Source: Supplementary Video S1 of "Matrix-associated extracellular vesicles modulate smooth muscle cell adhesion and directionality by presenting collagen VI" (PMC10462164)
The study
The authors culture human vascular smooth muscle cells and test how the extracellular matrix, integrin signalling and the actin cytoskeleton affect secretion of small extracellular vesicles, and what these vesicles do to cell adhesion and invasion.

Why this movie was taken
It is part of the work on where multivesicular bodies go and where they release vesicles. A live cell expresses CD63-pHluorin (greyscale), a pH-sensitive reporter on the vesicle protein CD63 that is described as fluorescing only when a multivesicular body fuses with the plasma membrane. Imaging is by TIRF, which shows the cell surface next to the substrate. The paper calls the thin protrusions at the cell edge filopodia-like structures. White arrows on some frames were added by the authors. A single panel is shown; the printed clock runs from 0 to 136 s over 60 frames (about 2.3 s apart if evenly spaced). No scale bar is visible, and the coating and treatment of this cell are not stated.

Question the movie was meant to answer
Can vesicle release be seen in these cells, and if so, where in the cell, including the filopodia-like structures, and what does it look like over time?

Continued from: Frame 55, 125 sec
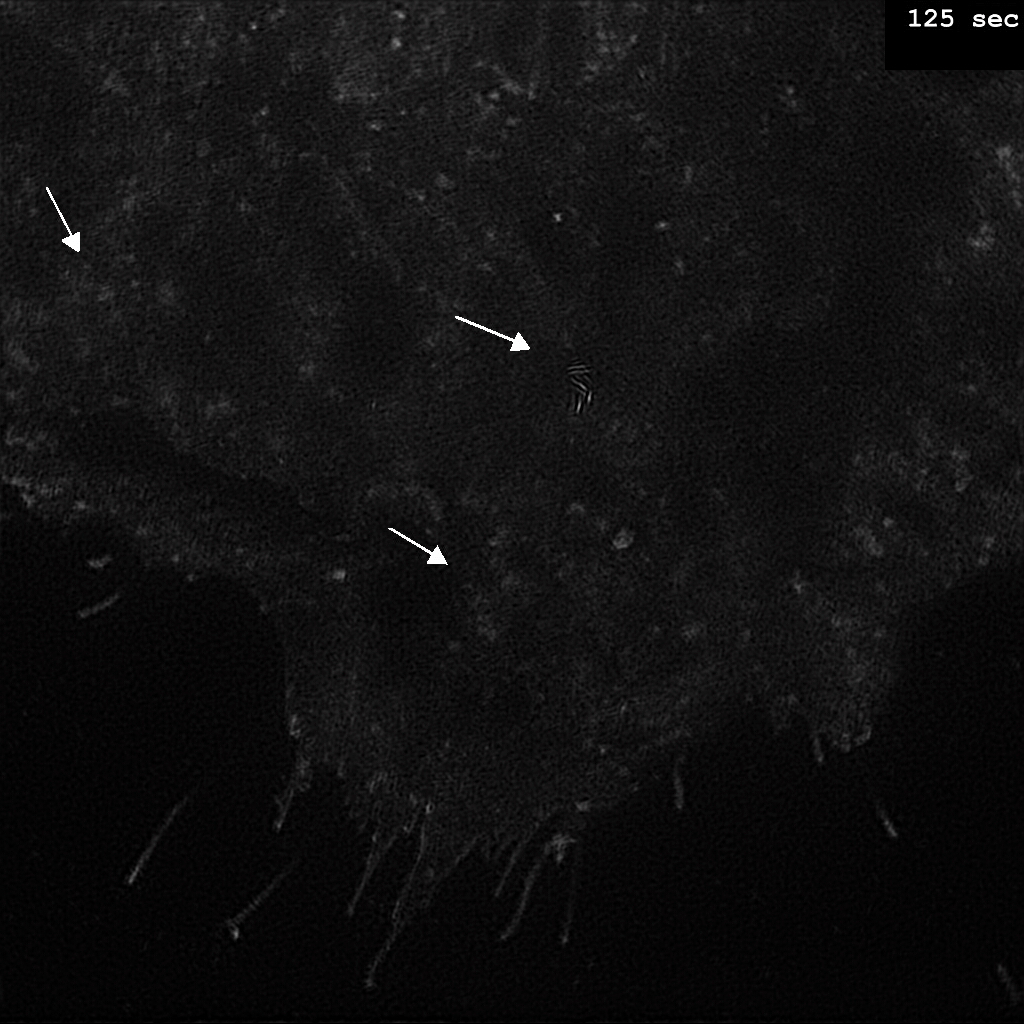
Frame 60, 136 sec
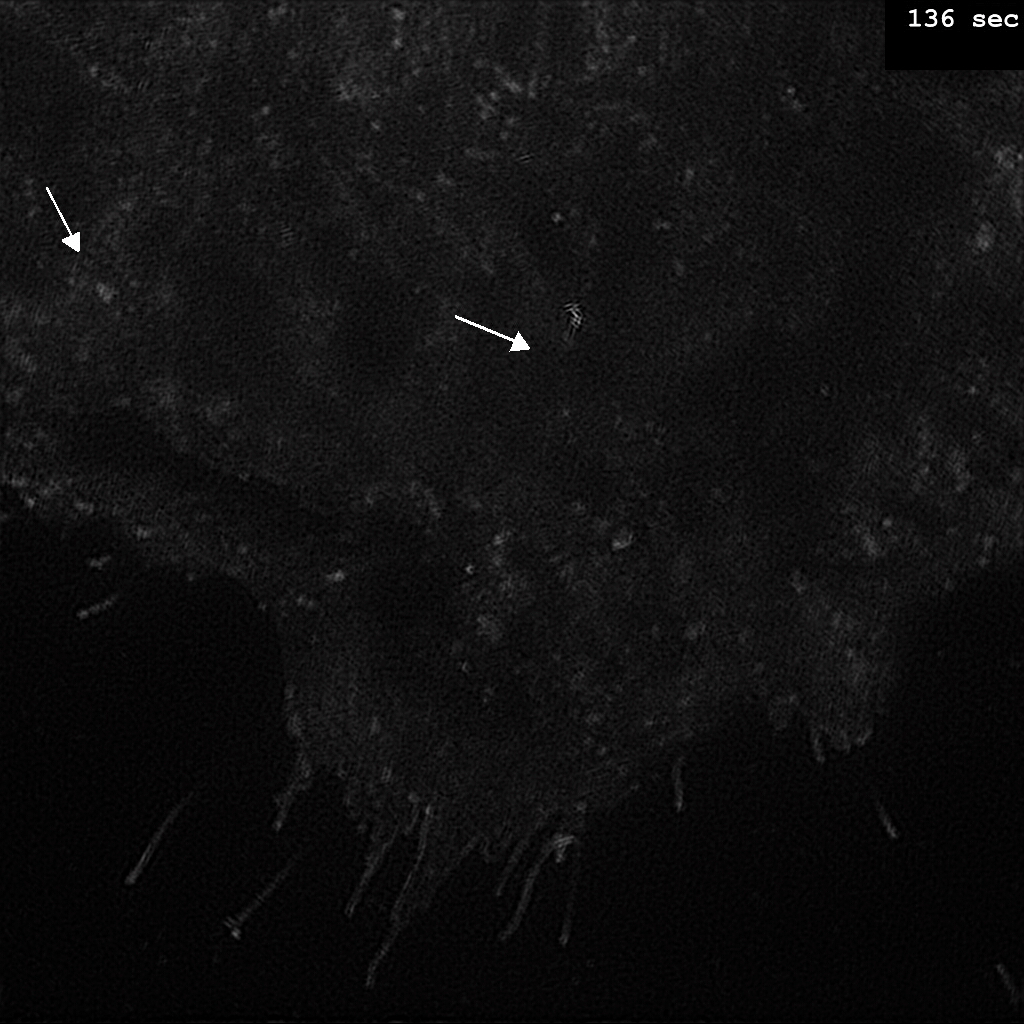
The cell probably fused two multivesicular bodies almost together, at the two marked sites that were quiet at 125 s. Toward the side of the cell, CD63 flared at 127 s as a striped signal with a diffuse halo; by 129 s a compact spot remained in the weakening haze, and both faded gradually to a faint remnant at 136 s. That fits CD63 spreading through the membrane, though here the core did not clearly outlast the halo, and a faint patch already lay at the spot. Nearer the lower margin, a compact spot appeared abruptly at 127 s, dimmed after 129 s and partly persisted without a clear halo, so retained vesicles or a newly arrived CD63 cluster are both possible.

The central structure did move: it travelled inward, away from the lower margin, in jumps separated by pauses, stayed bright and left no haze where it had been. This favours a non-acidic carrier or a drifting vesicle cluster over fusion at a fixed site.

The filopodia-like structures never flashed clearly. In this cell, probable release occurred beneath the cell body, occasionally near the edge; brief fusions between frames could have been missed.

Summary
A vascular smooth muscle cell packs CD63-bearing vesicles into acidic multivesicular bodies. When one fuses with the plasma membrane, its lumen neutralises and CD63-pHluorin should brighten. Here the cell stayed spread, with CD63 already on its base and filopodia-like structures, so release had to be read from sudden local changes over that surface pool.

The cell probably fused bodies at a central site at 7 s and again at 28–30 s, then deep under the cell body at 41 s. A third deep site brightened slowly from 65 to 71 s, sank and returned, so it is doubtful. At 85–88 s the cell flared at two more sites, one just inside the concave margin. A central spot visible since 76 s flared at 104 s and vanished, and two sites flared at 127 s. Some flashes faded within a few seconds, while others left a compact core or small spots. A bright structure seen from about 120 s moved inward, so it was probably not a fixed fusion. The filopodia-like structures kept their place and label. The general dimming, about 40% over the movie, is probably bleaching.

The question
The movie answers this partly. Probable release is visible beneath the cell body and once just behind the edge. It appears as an abrupt spot, often with a halo, usually fading within seconds; some remnants last longer. The strongest evidence is a flash at a fixed place with spreading haze: 28–32 s, 41–44 s, 85–99 s, 104–106 s and 127–134 s. The flash at 7 s spread less. Stripes alone prove little, because the moving structure was striped too, but it left no haze behind. The slow spot at 65–71 s and the haloless spot near the lower margin at 127 s are the weakest.

No clear flash occurred in the filopodia-like structures, but one cell sampled about every 2.3 s cannot exclude release there. Without a cargo or acidity marker, fusion is inferred and vesicle escape is not shown directly. In HeLa cells, CD63-pHluorin fusion signals lasted about 107 s on average, against about 2 s for a protein deposited in the membrane [PMC5839777], so the briefest flashes here could be mainly membrane CD63 spreading, or vesicles escaping quickly.

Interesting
First, the central base flashed twice at one site, about 21 s apart, then flared close by at 104 s, and the moving structure arose near there. This could mark a preferred docking zone, or one body reopening; HeLa cells showed no preferred fusion sites [PMC5839777]. Confidence is moderate for clustering and low for its cause. Faster imaging of many cells with labelled microtubules and adhesions, compared against random positions, would test it.

Second, the near-edge halo lost most of its strength by 90 s, while its core stayed almost steady to 97 s and then dropped. Membrane CD63 may spread while vesicles stay briefly held. Confidence is moderate. A second label on intraluminal cargo, or a brief acid wash that quenches exposed pHluorin, could separate exposed from enclosed pools.

Third, the moving structure stayed bright to 136 s, advancing in jumps and pauses. It may be a non-acidic CD63 carrier, or vesicles drifting beneath the cell. Confidence is high for movement and low for identity. Acid wash should quench external vesicles but spare an internal carrier, and microtubule depolymerisation could test for transport.

